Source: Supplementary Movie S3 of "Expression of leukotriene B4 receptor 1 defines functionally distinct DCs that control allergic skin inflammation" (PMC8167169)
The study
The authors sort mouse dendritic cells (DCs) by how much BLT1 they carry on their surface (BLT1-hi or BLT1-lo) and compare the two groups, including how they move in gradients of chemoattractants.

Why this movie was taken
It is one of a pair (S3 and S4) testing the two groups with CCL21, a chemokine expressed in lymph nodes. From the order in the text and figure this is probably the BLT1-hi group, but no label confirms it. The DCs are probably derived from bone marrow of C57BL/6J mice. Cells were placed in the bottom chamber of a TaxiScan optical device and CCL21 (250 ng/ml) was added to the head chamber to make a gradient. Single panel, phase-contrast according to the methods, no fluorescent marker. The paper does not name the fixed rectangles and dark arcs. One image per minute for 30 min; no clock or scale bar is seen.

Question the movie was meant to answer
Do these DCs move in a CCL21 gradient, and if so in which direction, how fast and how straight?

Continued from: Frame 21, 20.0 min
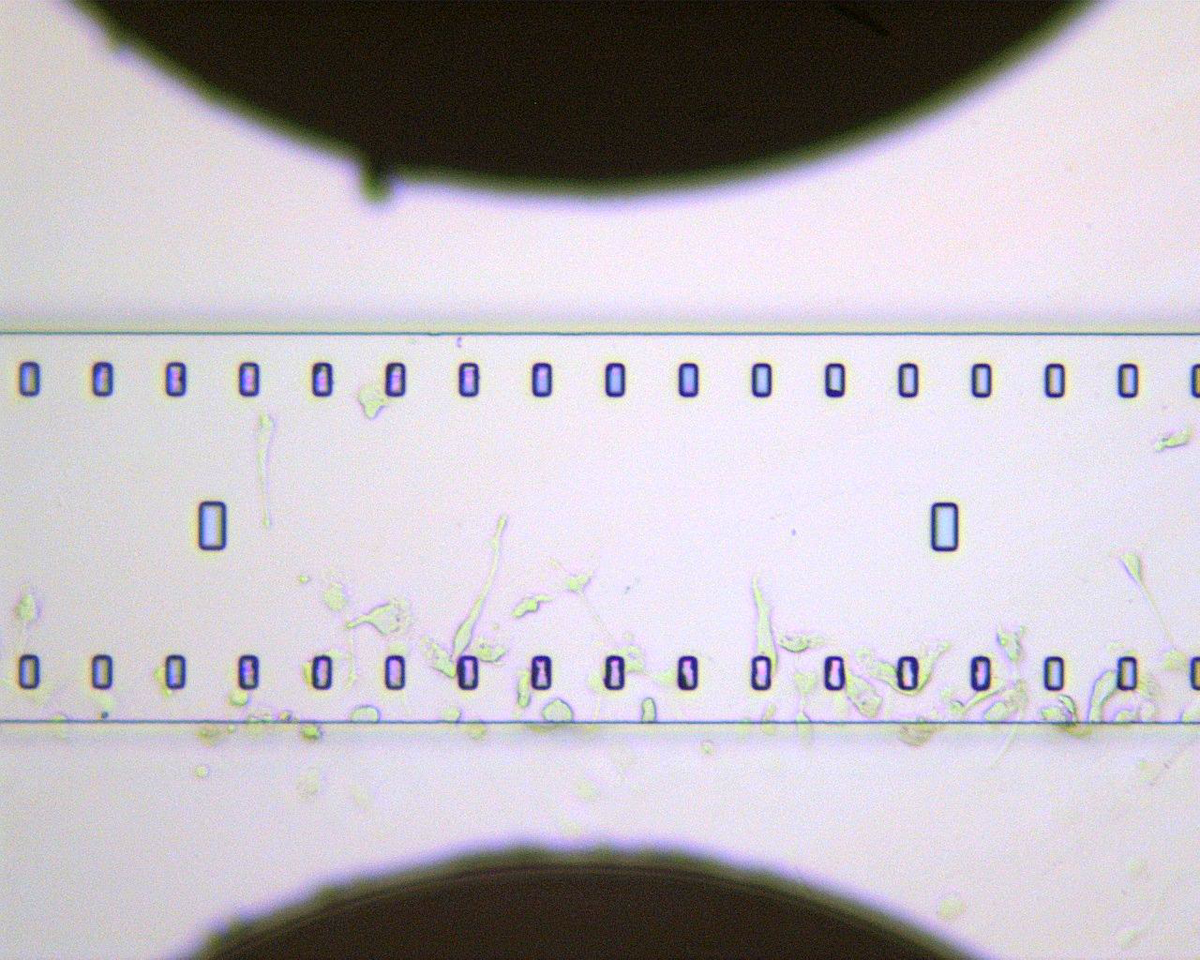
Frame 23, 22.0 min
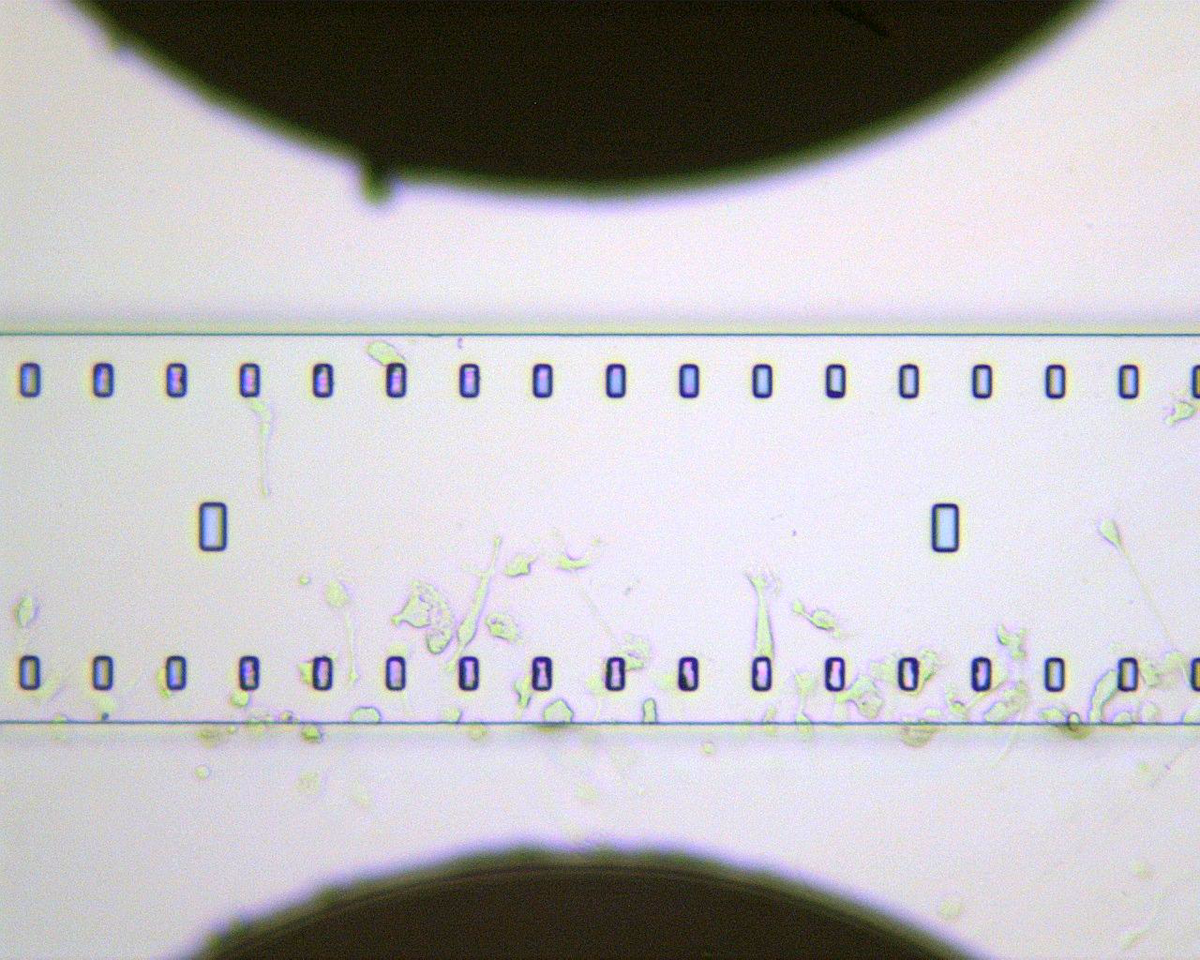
The dendritic cells are still migrating toward the CCL21 side, and the overtaking leader has nearly crossed the channel. It squeezes between the far spacers by 21 min and by 22 min lies just short of the opposite edge as a compact oval, about one-eighth of the channel width further on with little sideways drift.

The straight leader now shortens: its tail advances more than twice as far as its slowing tip, so rear retraction, probably myosin II-driven, outpaces protrusion. The anchored cell's process keeps retracting, yet its body shifts slightly forward on a thin tail, so the cell is shortening from the front rather than simply retreating.

Closer to the start, a small cell gains about one-tenth of the width, while two others splay or fork their fronts, probably through competing Rac-driven protrusions. A broad cell travels mostly sideways into a neighbour, so not every moving cell follows the presumed gradient. Many edge cells, including the oval one, remain put. Forward bias strengthens, but straightness remains uneven.

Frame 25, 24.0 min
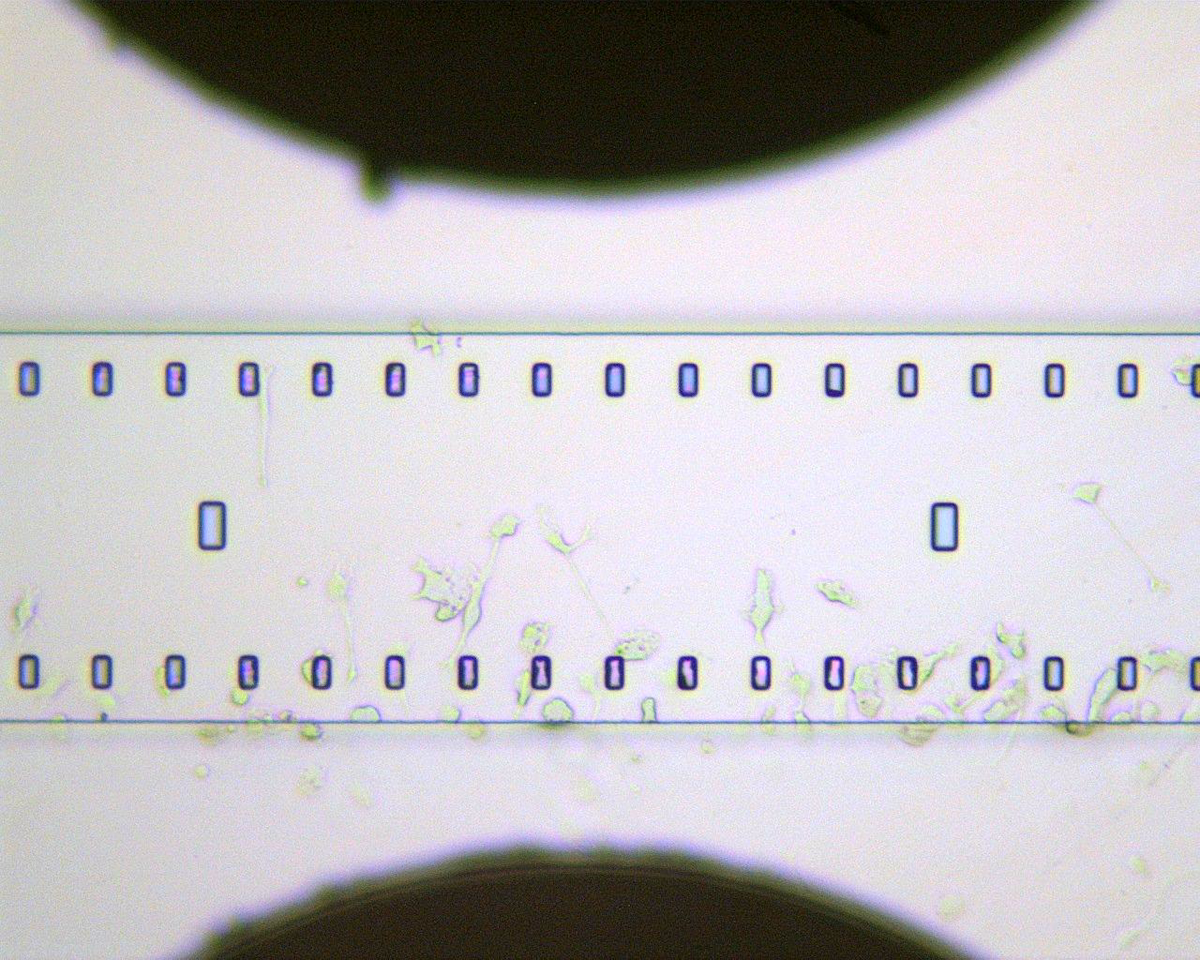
The first dendritic cell is now crossing onto the CCL21 side. The overtaking leader slides sideways about three times as far as it advances, then pushes an angular, several-pointed front over the edge by 24 min. The gradient may flatten there, or the edge itself may deflect the cell.

The straight leader is stretching again, correcting any impression that its rear had fully freed: its tip gains about one-twelfth of the channel width and reaches the far spacers, while its tail barely advances.

Near the other end, a long-tailed cell stays tethered until 23 min, then its tail shortens sharply by 24 min as its body moves forward faster. Release of rear adhesions, probably under myosin II tension, may have removed a brake. The forked cell keeps two competing arms and advances little on its thin tail.

A small cell gains one-tenth of the width and now touches a slender cell's tip, but a rounded cell nearby drifts sideways and slightly back. The bias is forward, not uniform; the oval cell stays put.

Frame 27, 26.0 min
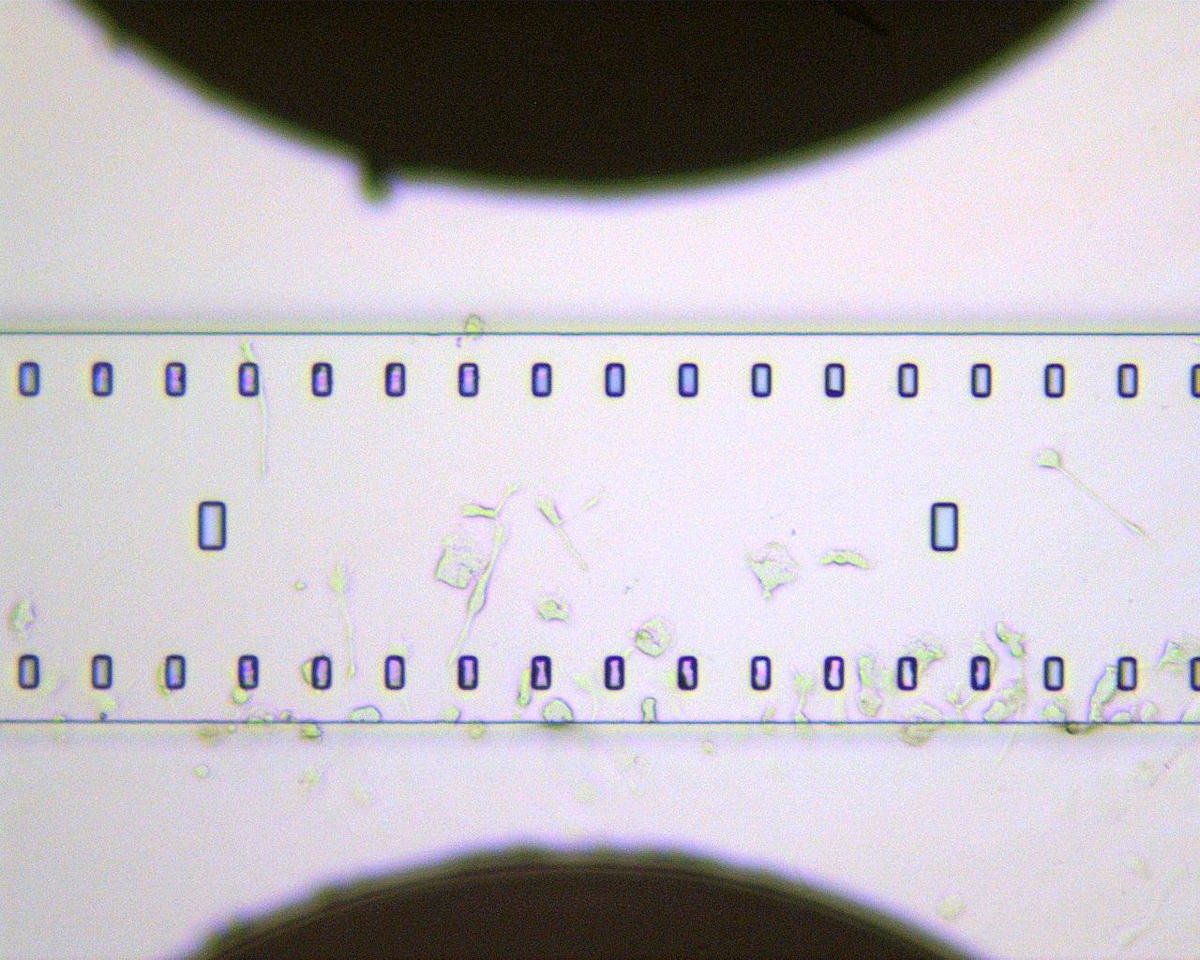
Several dendritic cells are now freeing their rears and turning that release into travel toward the CCL21 side. The forked cell resolves its competition: one arm becomes the front by 26 min while the other thins to a faint, apparently isolated piece, either left behind or joined by an unseen thread. The end of its tail moves up by about one-sixth of the channel width, twice its body's advance, so the tail loses nearly half its length; contraction probably pulled the rear in once one Rac-driven front prevailed.

Nearby, a tailed spindle draws up its rear, spreads a broad, many-pointed front and gains about one-tenth of the width. Its neighbour flattens into a crescent lying across the gradient and advances almost as far, so forward movement does not require an elongated shape.

The overtaking leader completes its crossing but mostly slides along the edge, then rounds up, perhaps where the gradient flattens. The straight leader bends around a far spacer and slows. The oval cell stays put: several cells share the forward bias, but not the whole population.

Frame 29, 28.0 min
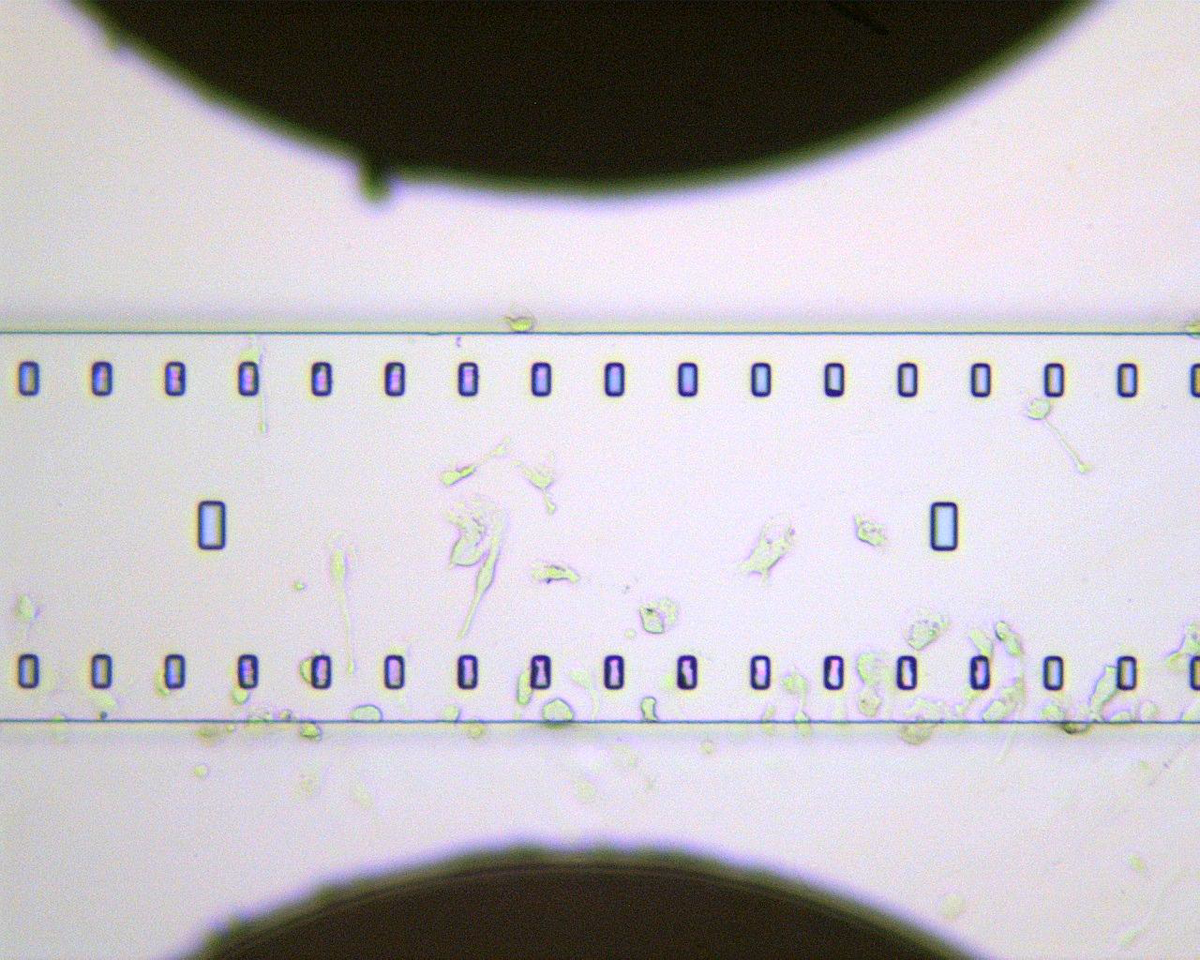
Rear release is now spreading through the migrating dendritic cells. The tailed cell far to one side advances steadily by about one-eighth of the channel width while its tail shortens by about a third. The straight leader's tail, nearly still before, moves up by about one-tenth of the width while its tip reaches the far edge. The long-anchored slender cell's rear also gives way, moving up by about one-thirteenth, probably under myosin II tension.

The previously forked cell draws its tail in faster than its body advances. Its faint side piece lies close beside the cell's rear at 27 min and is gone by 28 min, so it was probably still joined by an unseen thread and pulled in rather than left behind.

The thin process I assigned to that slender cell now stays with the small cell ahead as it advances, so it may belong to the small cell. Crosswise and rounded cells also gain ground, again without an elongated shape. The overtaking leader only slides along the far edge, consistent with losing a directional cue or being guided by the edge. The oval cell stays put. Shared forward movement supports chemotaxis, but a no-gradient control is still needed.

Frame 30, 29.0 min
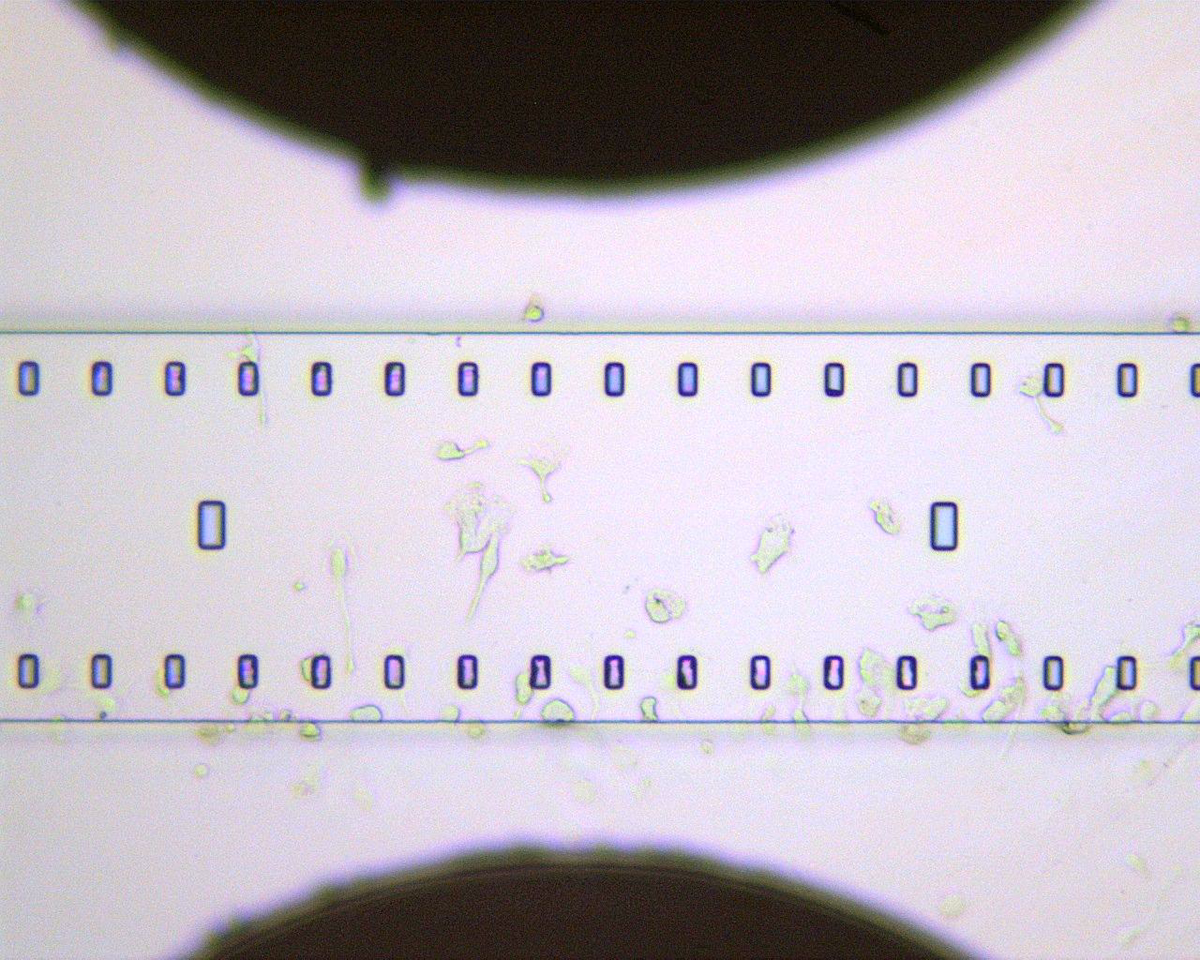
The dendritic cells keep pulling in their rears and moving toward the CCL21 side, and a second cell now sits past the far edge. It is compact and rounded, and is probably the cell that came in from beyond the field earlier and passed the far spacers by about 25 min; it returned to view at the side of the field, already past the edge. The tailed cell far to one side reaches the far spacers, gaining about one-seventeenth of the channel width while its tail loses almost half its remaining length. The slender cell and the small cell ahead advance at a similar rate. The small cell's process shortens and travels with it, supporting its reassignment to that cell. Myosin II probably drives these retractions.

Protrusion remains less settled: the forked cell splays two arms again while still advancing, so one front's dominance was temporary. The straight leader spreads sideways with its tail nearly fixed, another long-tailed cell stalls, and the oval cell never leaves.

Overall, a responsive minority migrates forward at up to about one-twentieth of the width per minute, with uneven straightness. CCR7-guided chemotaxis fits best, but BLT1's role needs the paired movie, and gradient dependence needs a control.

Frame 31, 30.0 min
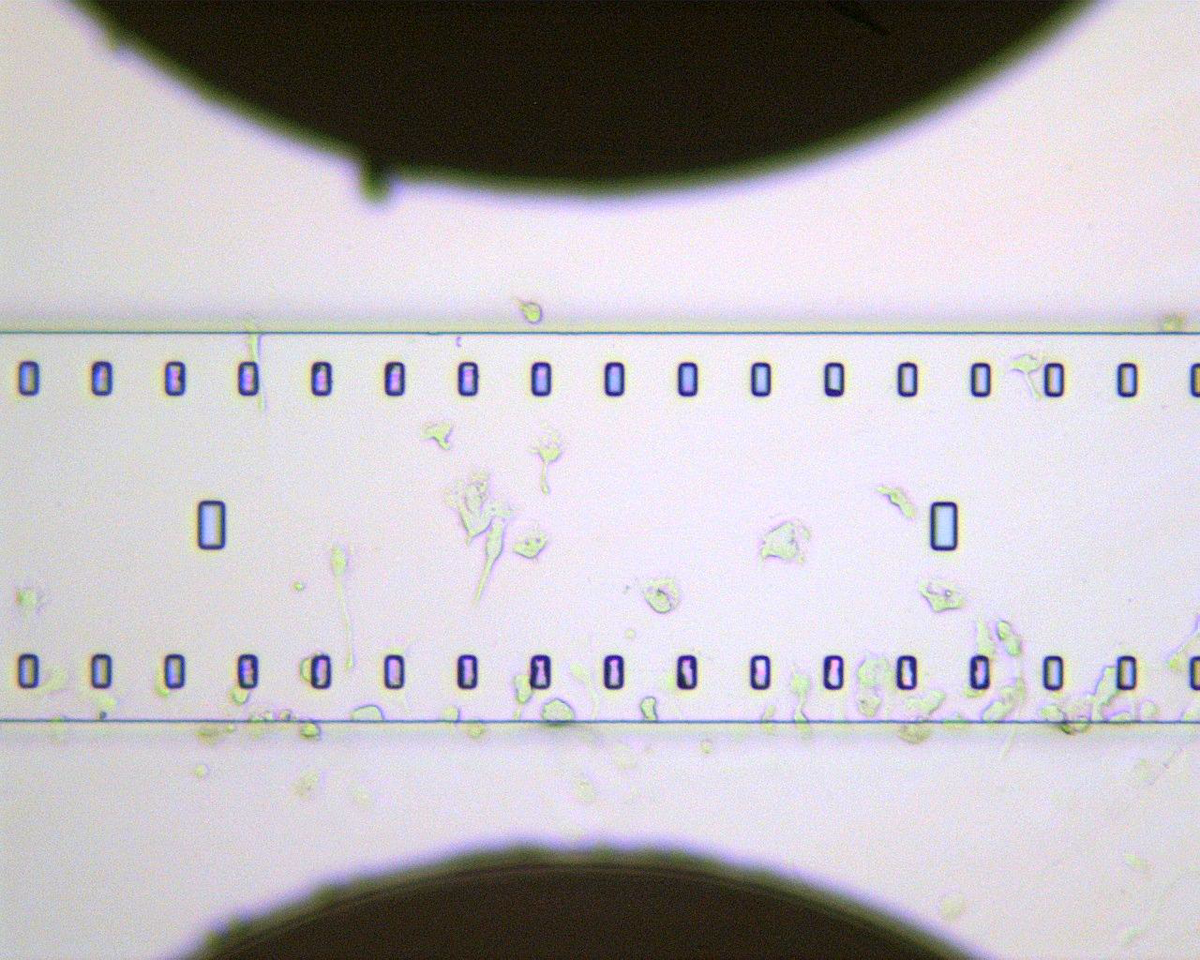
The dendritic cells end the movie still moving toward the CCL21 side, and several exchange competing protrusions for a single front. The straight leader draws in its sideways spread and pushes one narrow process over the far edge, while its tail follows by only about one-thirtieth of the channel width. Actin growth has probably been re-concentrated at one site, with the rear still partly held. The forked cell's arms give way to a rounded head with fine projections, and the small cell absorbs most of its process as it advances.

The tailed cell among the far spacers pulls its rear up faster than its front moves, again probably through myosin II. The rounded cell that had flattened crosswise becomes compact, drifting sideways as far as it advances, and one broad cell mainly spreads sideways. The two cells past the far edge are rounded and hardly move, so forward travel seems to end there.

The long-tailed and oval cells stay put. Travel is therefore mostly up the presumed gradient, at roughly one-twentieth of the width per minute in the faster cells, with uneven straightness. This fits CCR7-guided chemotaxis but does not prove it or isolate BLT1's contribution.

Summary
These dendritic cells, probably bone marrow-derived, travel by extending a front, probably by Rac-driven actin growth, and pulling in the rear, probably by myosin II contraction. In other work, CCR7 biases this machinery toward CCL21; neither receptor nor gradient is visible here. At 0 min the cells lie mostly along the loading edge. By 4 min a few push broad fronts into the channel, and by 8–11 min the leaders are elongated and moving across nearly empty space. Around 17–20 min more cells enter, with slender, splayed, broad or compact shapes. Progress depends on both ends: the anchored cell's process extends, then retracts from about 19 min, while several cells draw up their tails and gain ground at 24–30 min. The overtaking leader nears the far edge at 22 min, crosses at 24–26 min, then slides along it. By 30 min a second cell is past the edge, the straight leader's tip has crossed, and several cells occupy mid-channel, but many remain at the start.

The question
Largely answered for direction and speed, not for cause. A minority of cells move, and about four-fifths of one-minute steps in mid-channel carry them toward CCL21: compare 0, 11, 20, 26 and 30 min. A typical step is about one-thirtieth of the channel width per minute, and the faster cells cover about one-twentieth. If the channel has the 260 µm length described for this device [PMC5374612], that is about 8 and 13 µm per minute. Straightness varies: the straight leader holds its line, the far tailed cell runs steadily but obliquely, and others drift, reorient or stall. Because all cells start on one side, forward bias supports chemotaxis without excluding persistent random migration; uniform-CCL21 and no-CCL21 controls are needed. In the paired movie, S4, many more cells cross, dozens collect past the far edge by 30 min, and typical steps are faster, with a similar forward share. If this movie is the BLT1-hi group, high BLT1 goes with a weaker CCL21 response, mainly through fewer and slower movers rather than poorer direction. That rests on one unlabelled pair with different starting densities.

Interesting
First, long tails often persist while fronts advance, then shorten quickly. The far tailed cell moved forward almost as fast while its tail was stretched as after it let go, so a held rear does not always limit speed. The pattern is clear, the mechanism less so. In other work, blocking myosin II slowed DCs in CCL21 gradients without spoiling their direction, but hardly slowed them in 8 µm channels [PMC6474329]. Test with integrin blockade or mild myosin II inhibition while imaging adhesions.

Second, departures are staggered, and the oval cell never leaves, whereas in S4 the cells leave more as a band. Cells may differ in maturation, CCR7 or viability. Early cells might recruit later ones by secreting LTB4, as neutrophils do [PMC8262914], but if S4 is the BLT1-lo group, its stronger response argues against that. The heterogeneity is clear; the cause is speculative. Test with CCR7 and viability labels, then a BLT1 antagonist.

Third, cells stop travelling forward and round up once past the far edge: two cells here, dozens in S4. They may lose the gradient or the confinement of the shallow channel, or be held by the edge. Desensitized CCR7 is less likely, since CCL19 but not CCL21 is reported to trigger it [PMC8914285]. Confidence in the pattern is good, in the cause low. Test with a fluorescent tracer for gradient shape and a reversed gradient.

